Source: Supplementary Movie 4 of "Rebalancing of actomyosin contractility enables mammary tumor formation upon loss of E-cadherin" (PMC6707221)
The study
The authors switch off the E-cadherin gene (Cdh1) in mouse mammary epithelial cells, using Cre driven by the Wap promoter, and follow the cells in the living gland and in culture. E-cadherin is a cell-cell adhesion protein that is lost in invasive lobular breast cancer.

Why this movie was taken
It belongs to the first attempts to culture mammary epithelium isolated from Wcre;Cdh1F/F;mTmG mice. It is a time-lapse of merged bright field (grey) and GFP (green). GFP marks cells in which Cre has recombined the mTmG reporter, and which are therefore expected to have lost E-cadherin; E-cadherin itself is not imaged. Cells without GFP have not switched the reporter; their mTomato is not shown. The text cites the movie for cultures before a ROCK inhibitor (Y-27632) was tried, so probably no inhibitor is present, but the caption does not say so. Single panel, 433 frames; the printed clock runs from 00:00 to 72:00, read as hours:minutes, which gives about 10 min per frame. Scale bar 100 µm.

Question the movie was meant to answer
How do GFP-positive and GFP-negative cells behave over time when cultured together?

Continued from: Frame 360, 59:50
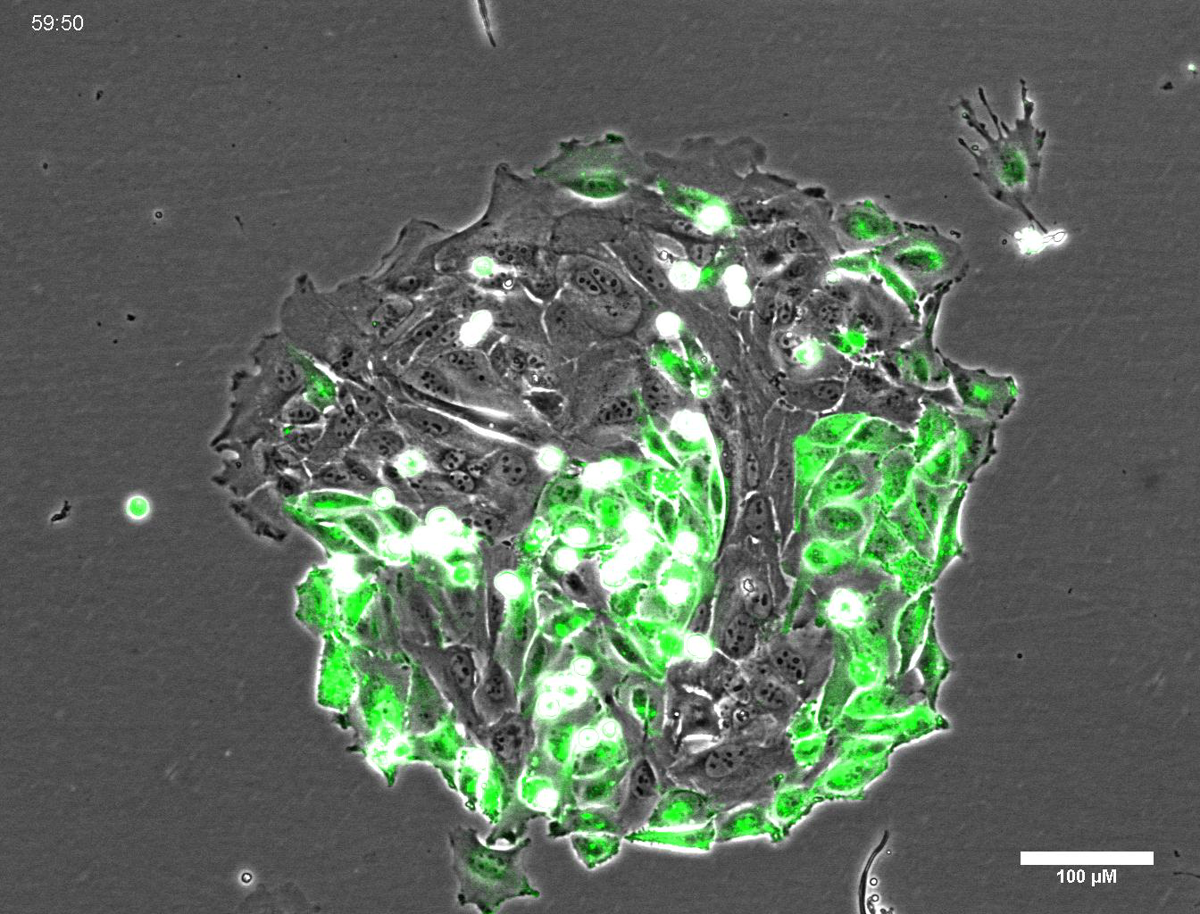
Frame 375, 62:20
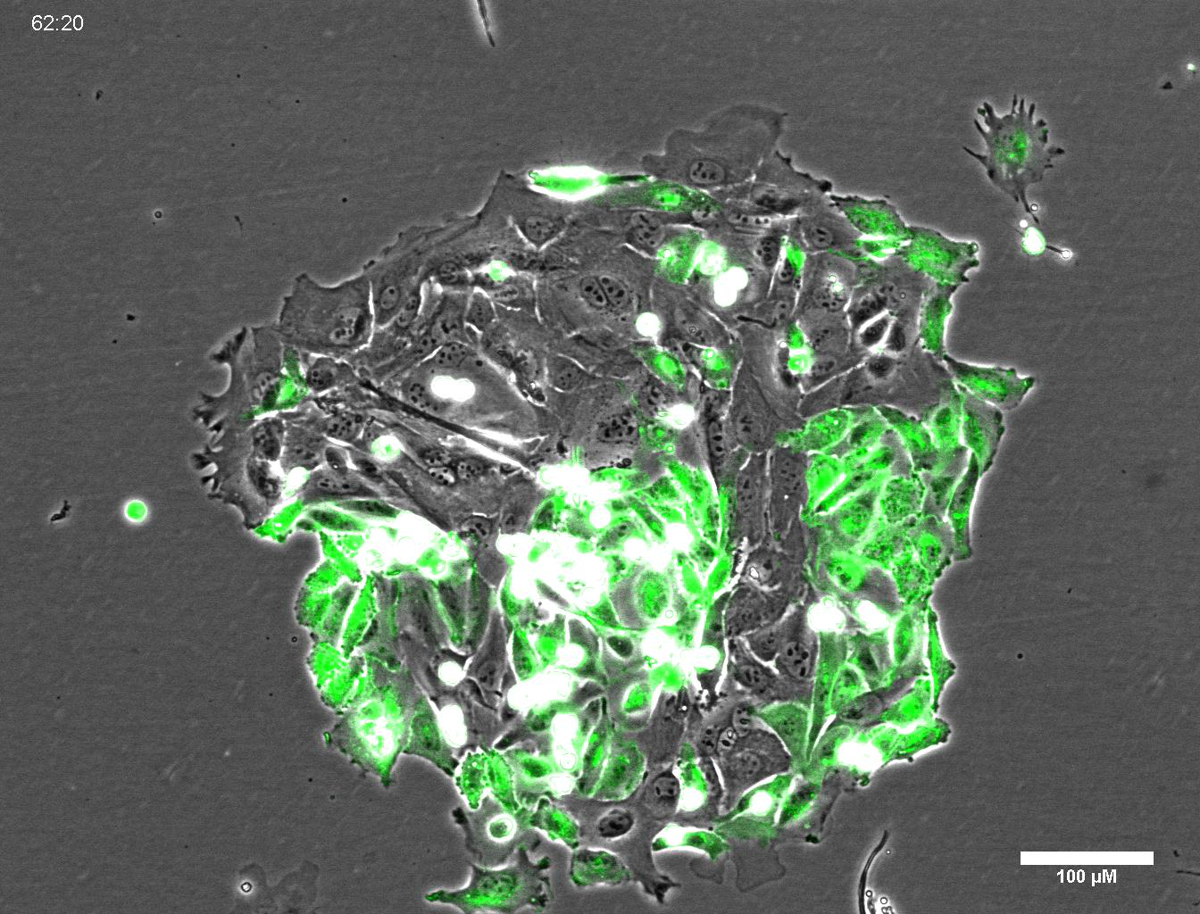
GFP-positive cells at the bottom rim contract so strongly that the chain bridging the lower and right groups breaks. Its slender cells draw up between 60:10 and 60:30 and many are balls by 60:40; the GFP-positive area there falls by more than half and has regained about two-thirds by 62:20. GFP-negative or dim cells have extended lamellipodia into the vacated margin. Shared actomyosin tension or failing substrate adhesion would explain so abrupt a loss, though some of the balls may be dividing.

Neighbours can in fact divide together: at the left rim two adjacent GFP-positive cells round at 60:50, are doublets by 61:10 and have respread by 61:30. They kept their place on the rim throughout, so full rounding need not lead to shedding.

Rounded cells now crowd the central patch's left side and the upper edge of the lower-left group. In the patch's lower right, however, a large spread GFP-positive cell comes into view as balls clear, so some balls lie on an attached layer.

Near the top, one cell of the recently rounded pair seems to have respread by 61:00, fitting mitosis, while the doublet stays round. A top-rim GFP-positive cell contracts only after 62:00, and a gap opens between GFP-negative cells at the upper right. The isolated dying sister is now a compact remnant with small fragments.

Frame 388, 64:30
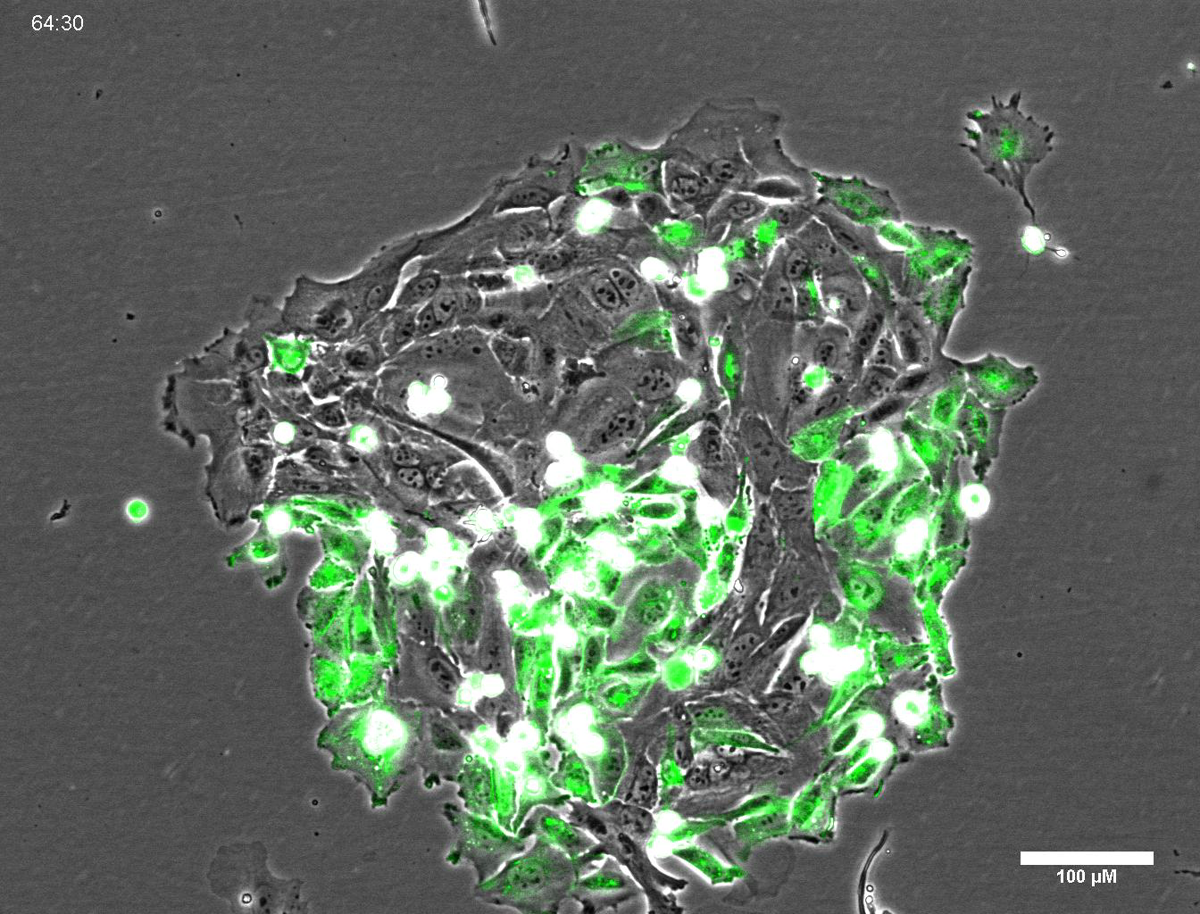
The central GFP-positive patch is thinning from a heap into an attached layer with discrete round cells on it. Its crowded left side breaks up from about 63:00, exposing many spread GFP-positive cells by 64:30, so the heap was not wholesale death beneath; balls may have respread or shifted off.

The right-hand group does the opposite. It stays closely packed until 63:50, then several cells round and gaps open by 64:30. This repeats its earlier contractions, but division could explain some roundings.

At the bottom rim, GFP-positive cells respread and rebuild much of the chain, so the break I described was reversible. The cell that left also spreads back against the island. Nearby, a GFP-positive cell separates from its group and inserts between GFP-negative cells, another sign that sorting is incomplete.

GFP-negative cells at the left push out a broad lamellipodium, while those behind contract. A pair of round bodies there shifts and becomes lobed, probably dying cells lying loosely on the sheet.

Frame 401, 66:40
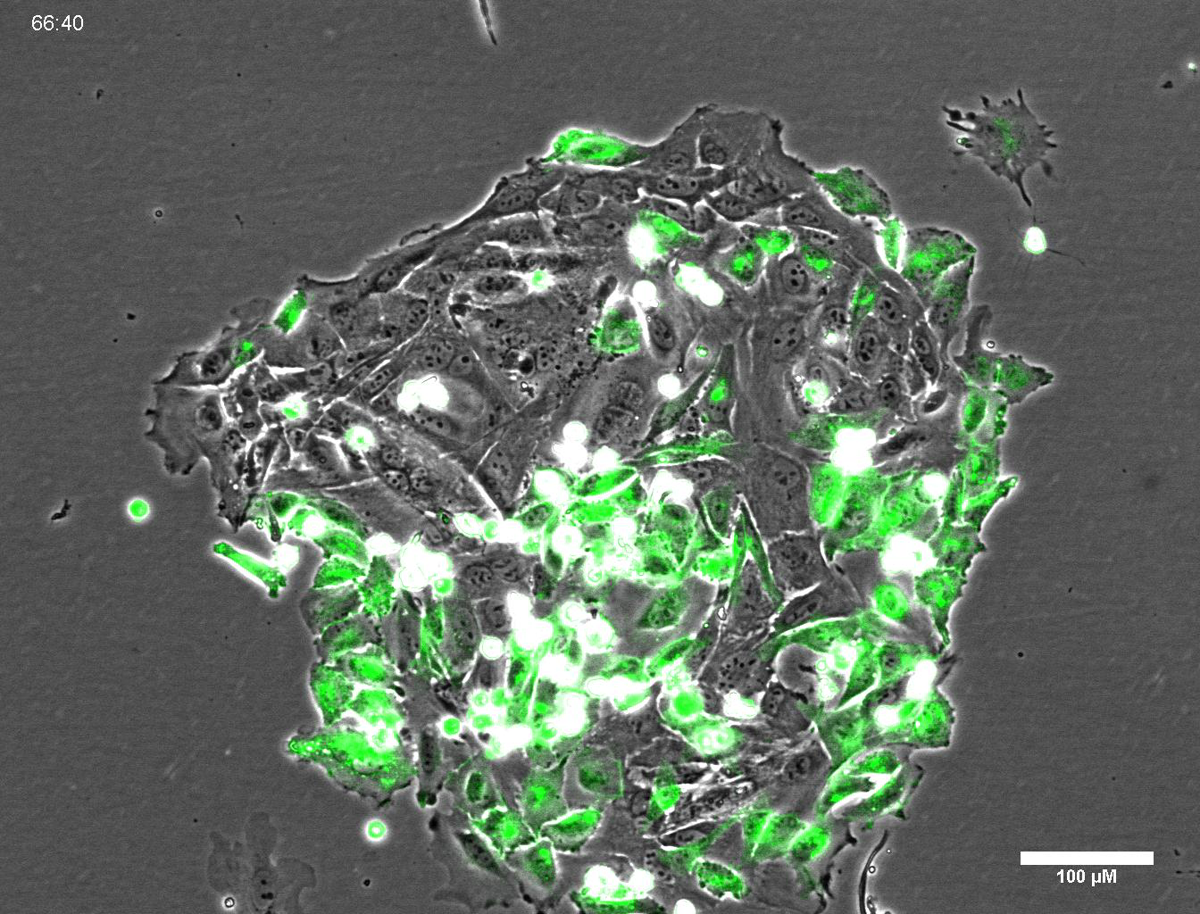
GFP-positive cells at the rim contract and come loose to different degrees. At the left rim, a GFP-positive cell that was spread against the sheet contracts into a short rod by 66:20. Most of it now lies outside the sheet, but its inner end still touches a rounded body at the edge. It shrinks as it moves out, so strong contraction or weak substrate adhesion seems likelier than crawling away, and whether it will leave is open. Actual loss occurs at the lower left, where a round GFP-positive body is free outside the rim by 66:20, leaving the spread cells there in place.

Other contractions reverse. The right group closes most of its new gaps by 65:40, and a GFP-negative edge at the upper left draws in at about 65:40 and is flat again by 66:20. A right-rim GFP-positive cell rounds by 65:40, looks paired at 66:00 and has respread by 66:40, which fits mitosis.

The central patch loosens: flat, GFP-poor cytoplasm shows around one spread cell, rounded cells build up again at the lower left, and slender GFP-positive cells extend into the GFP-negative strip, blurring that boundary.

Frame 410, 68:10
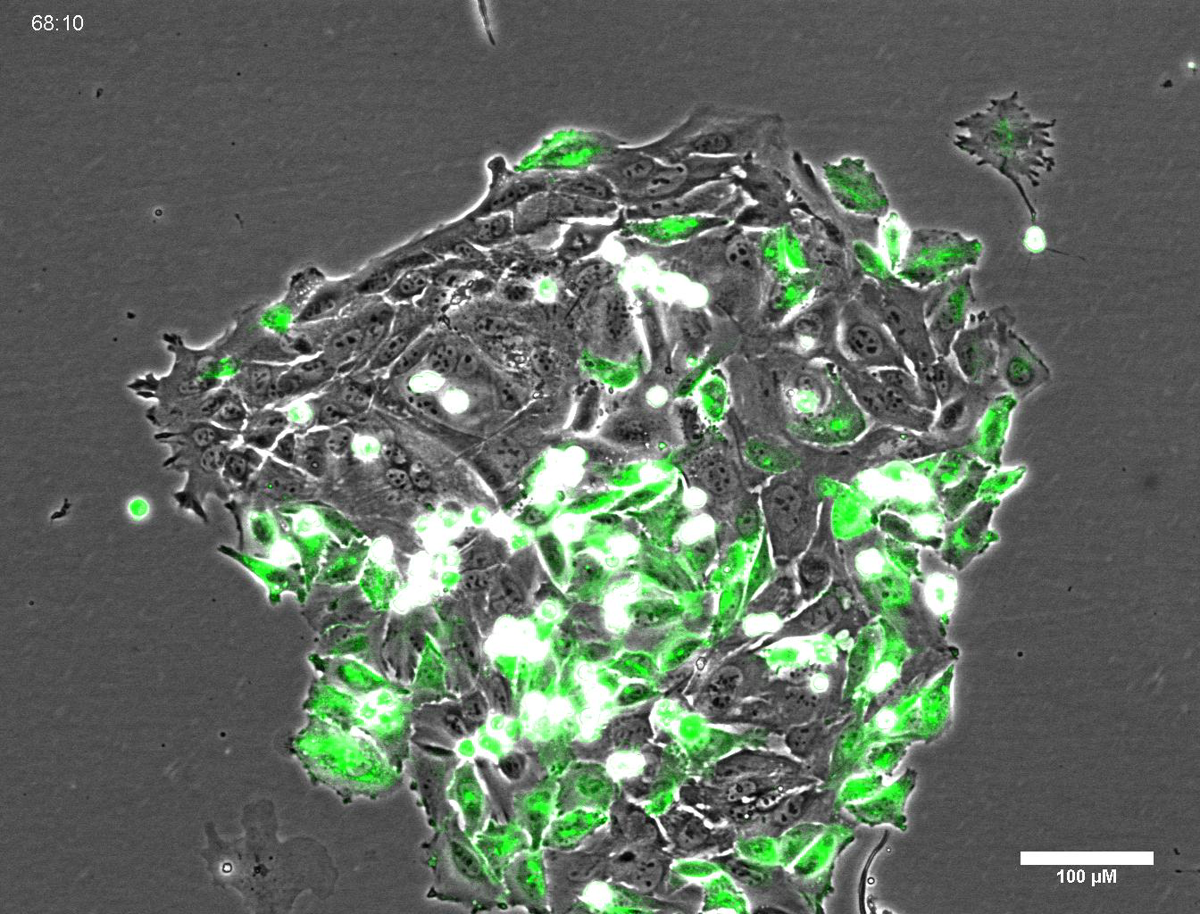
Contraction is pulling cells apart on both sides of the island, but some of it reverses. The GFP-positive rod at the left rim stays contracted until about 67:40, then broadens and is joined to the sheet again by 68:10. It therefore kept its substrate adhesion and can rejoin. The ball that had lain against its inner end does leave: it is free in the medium at 67:00 and gone by 67:10. A shed GFP-positive body at the lower left has drifted away, while the large rim cell above it has respread into a smooth-edged disc.

The right group loosens again: bright, rounded cells accumulate from 67:00, its flat GFP-positive area shrinks by nearly a third in under two hours, and its large cell draws in beside a gap. Below it, a spread GFP-positive cell shrinks by 67:40 into a narrow, bright body, with flat, GFP-poor cells around it.

GFP-negative cells contract as well. Their broad left lamellipodium becomes spiky from 67:20 and clefts open behind it, while cells above the central patch pull back from about 67:40. Those near the bottom instead flatten. Shared contraction, perhaps driven by culture conditions, fits this better than E-cadherin loss alone.

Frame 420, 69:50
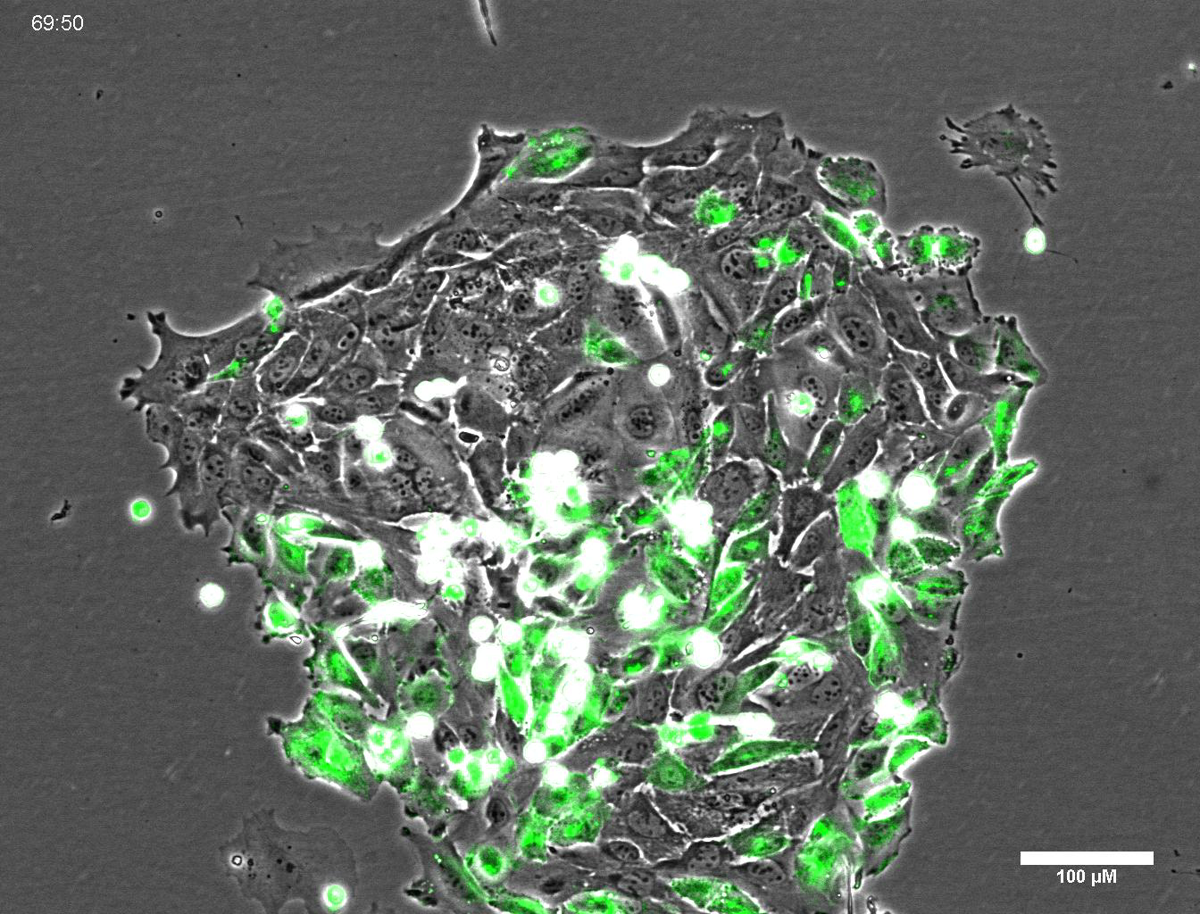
GFP-positive cells are still dividing late in the culture, even as others round up and leave. At the upper-right rim, one rounds by 68:40, is elongated by 69:00 and is two small cells by 69:30. Its neighbour rounds only by 69:20, and two cells are respreading side by side there by 69:40. This staggered sequence fits mitosis better than shared contraction. Another, among GFP-negative cells right of centre, is split in two by 69:00.

Loss continues at the same time. A rounded body slips off the left rim by 68:50 and lies just outside it, and a GFP-positive one is free below by 69:30. The rod-shaped cell beside the former body stays: it rounds into a spiky ball against the rim at 68:50 and is spreading there again by 69:50, confirming that it had rejoined.

The central patch opens further, with ragged gaps on its upper left, while lower cells of the right group flatten together. GFP-negative cells also differ: one in the strip abruptly contracts into a star after 69:30, whereas upper-left cells extend a broad lamellipodium, probably because local tension and adhesion vary.

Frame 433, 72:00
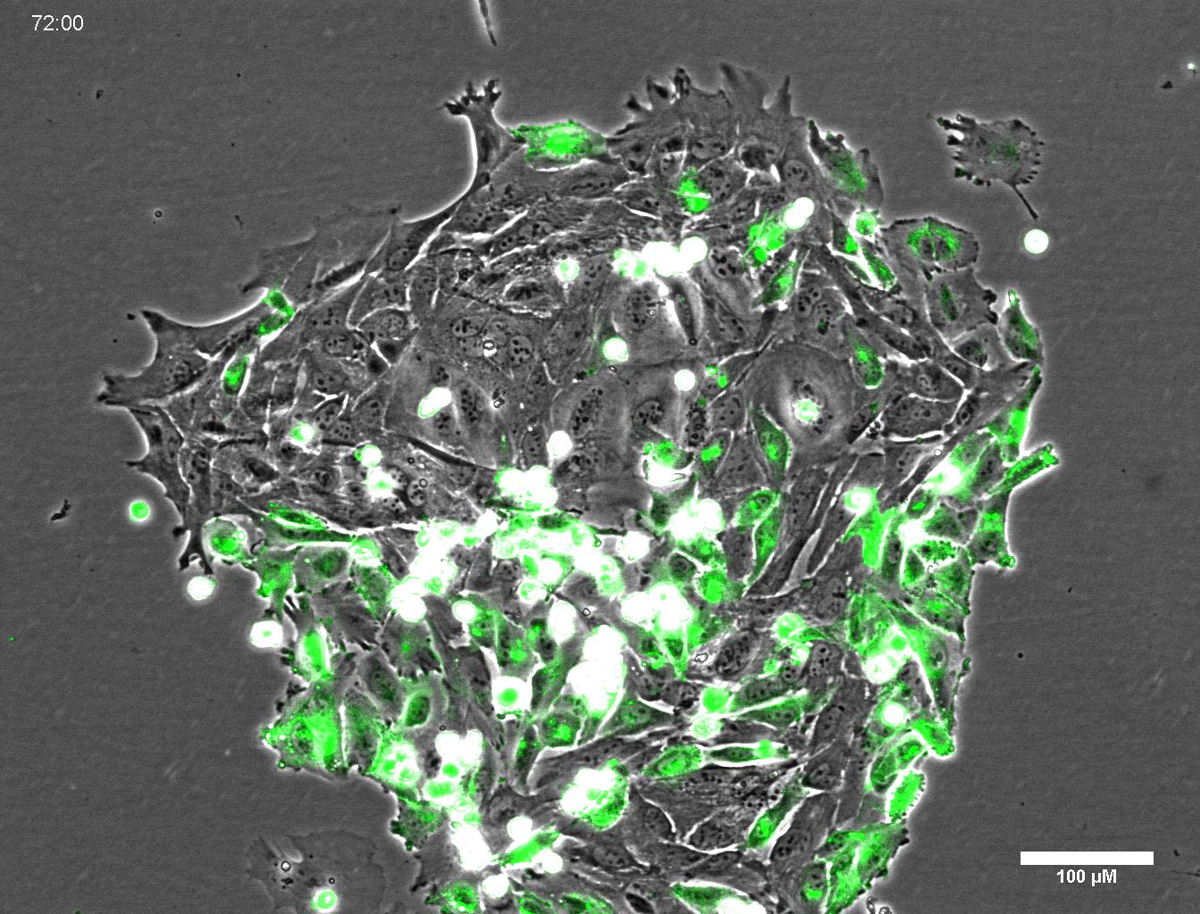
By the end, GFP-positive cells persist in the island but still round up far more than their GFP-negative neighbours. In the central patch, a broad GFP-positive cell visible by 70:30 rounds up between 71:00 and 71:10; a bright ball lies in its place beside a new gap, either contracted or entering mitosis. At the left rim, the cell that had rejoined the sheet rounds at 71:50 and is slightly elongated by 72:00, which could be a division or the start of shedding. Another in the right group draws into a branched shape after 71:40.

GFP-negative cells mostly spread: those at the top push out finger-like protrusions from about 71:00. The strip, with its star-shaped contraction, relaxes into slender, aligned cells.

The late upper-right pair is now a smooth disc with two nuclei. A thin line of membrane GFP has run between them ever since the division, so they are probably two sisters holding a tight contact, not one binucleate cell.

Over 72 hours, GFP-positive cells divided, made unstable contacts and were repeatedly shed, with little migration. Human MCF10A cells without CDH1 likewise keep contacts but adhere weakly to the substrate and close wounds slowly (PMC4131020). Poorly restrained actomyosin could add to this, which ROCK inhibition would test; E-cadherin loss remains unconfirmed.

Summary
In an epithelium, adhesion between neighbours must balance each cell's actomyosin pull. This mosaic mammary island first spread and proliferated. It grew from about 200 µm across at 00:00 to roughly 700 µm at 72:00, when its lower edge had left the field. GFP-positive cells attached, spread and divided repeatedly, with rounded cells rising fourfold by 30:00–32:00, and had built compact patches by 33:00. From about 41:40 these patches loosened, and rounded cells piled up and were shed from the rim: about 12–14 bright balls were visible at once at 40:00–44:00, about 25 by 45:00 and about 70 at the end. At least some shed bodies carried GFP. Some balls were daughters of divisions that never respread; others divided or recovered, and one free GFP-positive ball landed and respread (50:50–52:00). Groups contracted and respread over minutes to hours. GFP-negative cells mostly stayed flat and extended lamellipodia, but they also contracted at times. By 72:00 spread GFP-positive cells remained, many among GFP-negative ones. Poorly restrained actomyosin after E-cadherin loss would fit this, but neither was measured.

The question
The movie answers this partly. Both populations spread, and GFP-positive cells clearly divide, but they are less stable. They form separate groups, contract, round up and detach, while GFP-negative cells keep a flatter, more continuous sheet. GFP-positive cells covered nearly half the island at 24:00 but only about a quarter at 72:00, as the GFP-negative sheet kept expanding; glare and dim signal make this approximate. The frame at 33:00 shows GFP-positive cells proliferating and cohesive; those at 53:10, 62:20 and 72:00 show rounding and shedding concentrated in their regions. They migrate little, and many persist. The movie does not establish the cause, because E-cadherin, myosin and death markers are absent. Glare and overlap hide the genotype of many round cells, there is one island, and crowding differs between groups. Human MCF10A cells lacking CDH1 also keep contacts but are rounder, adhere weakly to the substrate and migrate slowly (PMC4131020). Without a ROCK-inhibitor comparison, a role for contractility is a guess.

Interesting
1. Failed respreading after division may feed the rounded cells. GFP-positive cells that rounded at 16:00, 18:20 and 34:20 became doublets or lengthened, and then one or both products stayed round for hours, although the ball at 16:00 flattened after ten. Weak substrate adhesion or high cortical tension could cause this. I am fairly sure of these cases, not of how common they are. The number of balls climbs only after about 44:00, so falling residual E-cadherin, crowding or ageing medium may worsen it. Following lineages of both genotypes, with and without Y-27632, and staining E-cadherin and P-cadherin at successive times would test this.

2. Neighbouring cells round or contract together and recover, sometimes across genotypes (52:00–52:30). Tension may spread through remaining contacts, or a culture disturbance may act on all cells; but two neighbours at 60:50 were dividing together. I am fairly sure of the contractions. Imaging myosin, calcium and chromatin, cutting junctions by laser and adding Y-27632 would help.

3. Several large, flat GFP-negative cells appear binucleate (53:10, 62:20). In the lactating gland binucleate alveolar cells arise by failed cytokinesis (PMC4844753); fusion is another possibility here. I am moderately sure, since overlap could mimic it: the GFP-positive disc with two nuclei at 72:00 has membrane GFP between them and is probably two sisters. Nuclear and membrane reporters, followed through division, would decide.

